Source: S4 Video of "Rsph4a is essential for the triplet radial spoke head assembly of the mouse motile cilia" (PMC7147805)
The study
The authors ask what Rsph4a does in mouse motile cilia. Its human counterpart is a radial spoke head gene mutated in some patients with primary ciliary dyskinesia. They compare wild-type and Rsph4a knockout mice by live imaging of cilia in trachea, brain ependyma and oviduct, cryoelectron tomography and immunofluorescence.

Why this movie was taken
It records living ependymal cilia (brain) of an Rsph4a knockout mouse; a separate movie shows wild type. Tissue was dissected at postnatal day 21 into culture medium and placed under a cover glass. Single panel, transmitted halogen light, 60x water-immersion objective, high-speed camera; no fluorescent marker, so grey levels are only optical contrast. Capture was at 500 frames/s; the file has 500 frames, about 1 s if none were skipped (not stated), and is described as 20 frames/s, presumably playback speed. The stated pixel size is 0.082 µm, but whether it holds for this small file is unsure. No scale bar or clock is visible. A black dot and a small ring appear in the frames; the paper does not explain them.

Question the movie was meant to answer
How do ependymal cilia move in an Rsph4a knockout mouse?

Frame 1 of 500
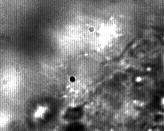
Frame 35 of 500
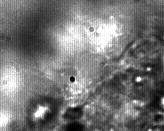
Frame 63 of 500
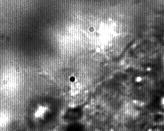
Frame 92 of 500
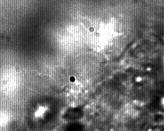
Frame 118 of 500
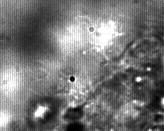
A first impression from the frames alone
Repeated slow excursions: out as a point, back as an arch on the same displaced side. Frames: a bright point leaves the tuft several times (near frames 8, 118, 214-229, 286-314 and 397-407) and gives way to a streak or arch as it draws back, slightly farther from the dark particle, in five excursions. Knowledge: radial spoke heads help keep the beat planar, and RSPH4A-deficient human airway cilia can rotate. Inference: a leg difference that is always on the same side suits a narrow tilted loop seen nearly from the side, in brain cilia as well as airway. The separation is close to the resolution limit, and a planar beat with differently bent halves could look similar.

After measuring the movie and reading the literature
Slow narrow clockwise loops of a mutant cilium
At the edge of one tuft in one brain-tissue movie from an Rsph4a knockout mouse, a bright point went out and came back along a slightly displaced line in four of four complete swings, but the paper already reports clockwise rotation in this movie, and normal brain cilia can also trace narrow loops.

What the claim needs first. To call this a tilted rotation caused by missing spoke heads, one would need a view from above or a second focal plane, and a wild type that lacks it. Neither is available. In the wild-type movie, 9 of 24 tracked sites also keep one sign, and the automatic tracker failed to recover the reported clockwise rotation in knockout trachea. One optical test also came out against the loop: a dark halo that switches sides between the two legs makes a single line look like a loop of the measured size.

Within those limits the observation stands. Cilia of the brain ventricles normally sweep back and forth. At the lower-left edge of the upper tuft, a bright feature makes five excursions, the first cut off by the start of the movie. In four of four complete ones the return lies farther from the dark dot on average, enclosing 7 to 26 square pixels clockwise on screen. Position by position, 35 agree, 3 oppose and 3 are within error. The sign survives all twelve analysis settings, and symmetric synthetic spots give at most 1.8. The actual halo changes by only 4-8 grey levels, without the simulated side flip, so it probably explains only part. The feature is dimmer on return in five of five excursions and clearly longer in four. Its track does not jump at the turn, although a second bright peak competes in 26 of 144 return frames and never on the way out, so a neighbouring cilium remains possible.

The mechanism is open. The loop is only 0.12 to 0.22 as wide as long, and its gap is near the optical limit. Normal rat ependymal cilia lean about 12 degrees to opposite sides in their two strokes, which alone produces a narrow loop of fixed sense. Wild-type blobs in the paper's own movie also become streaks.

Nor is it new. The paper reports irregular motion including rotation in all knockout ependymal cells, captions this movie as clockwise rotation mixed with planar beating, and draws a loop at the other tuft of this field. Rsph9 knockout ependyma rotates too. Senses across the whole movie are mixed. What is left is a small measurement on one feature, and a lead on tempo: no spectral peak here against about 27 beats per 500 frames in wild type, one clip each.

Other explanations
1. Near-planar beat with differently deviated halves: about 30%, roughly half of the 60% above. For: checks. Against: nothing decisive.
2. Point and return streak are different neighbouring cilia: about 20-25%. For: a second peak above 70% of the tracked one occurs in 26 of 144 return frames (14 of 37 in the last excursion) and 0 of 193 outward frames; faint arches lie beside the point. Against: no gap or jump at the turn (largest step 1.21 px; contrast near the turns at least 22).
3. Focus or halo asymmetry on one optical path: about 15%. For: a flipping dark halo alone reproduces the areas, and the measured change has the right sign. Against: the measured change is 4-8 levels without the simulated flip.
4. Drift, compression or tracker bias without halo: under 5% (static marks jitter by 0.03-0.27 px; false area up to 1.8 px2).

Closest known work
Nearest: PMC7147805 (source, passages opened). Same movie; rotation mixed with planar beating already stated. Left over: per-excursion signed areas for one feature at the second tuft.
PMC7382491 (passages opened): Rsph9 knockout mouse ependyma, disorderly rotation from the top, lower-amplitude strokes from the side, frequency not significantly changed. Different gene, same class of phenotype.
PMC3555703 (passages opened): normal rat ependymal cilia deviate about 12 degrees right in the power stroke and left in recovery, 27.7 Hz at 30 C. Ordinary source of a narrow signed loop.
PMC9257073 (passages opened): human RSPH4A variants, rotating nasal cilia at normal frequency. Airway; cites Shinohara 2015 for rotating Rsph4a knockout airway cilia (not opened).

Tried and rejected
Track census in the main movie: 40 clockwise, 27 anticlockwise (28 versus 13 with |area| above 4; upper half 7 versus 4): mixed senses, fragmentary and unclosed tracks, no common sense established. Wild type: large blobs gave random signs because the tracker jumps; small sites kept one sign in 9 of 24. S2 knockout trachea as positive control failed: 18 versus 17 tracks and 2 versus 2 windings, so the census cannot see a reported rotation and its negatives carry no weight. Wild-type blobs also turn into streaks or fade within a beat, so point-to-streak is not specific to the knockout. Asymmetric-halo simulation came out against the loop; the measured halo change is smaller.

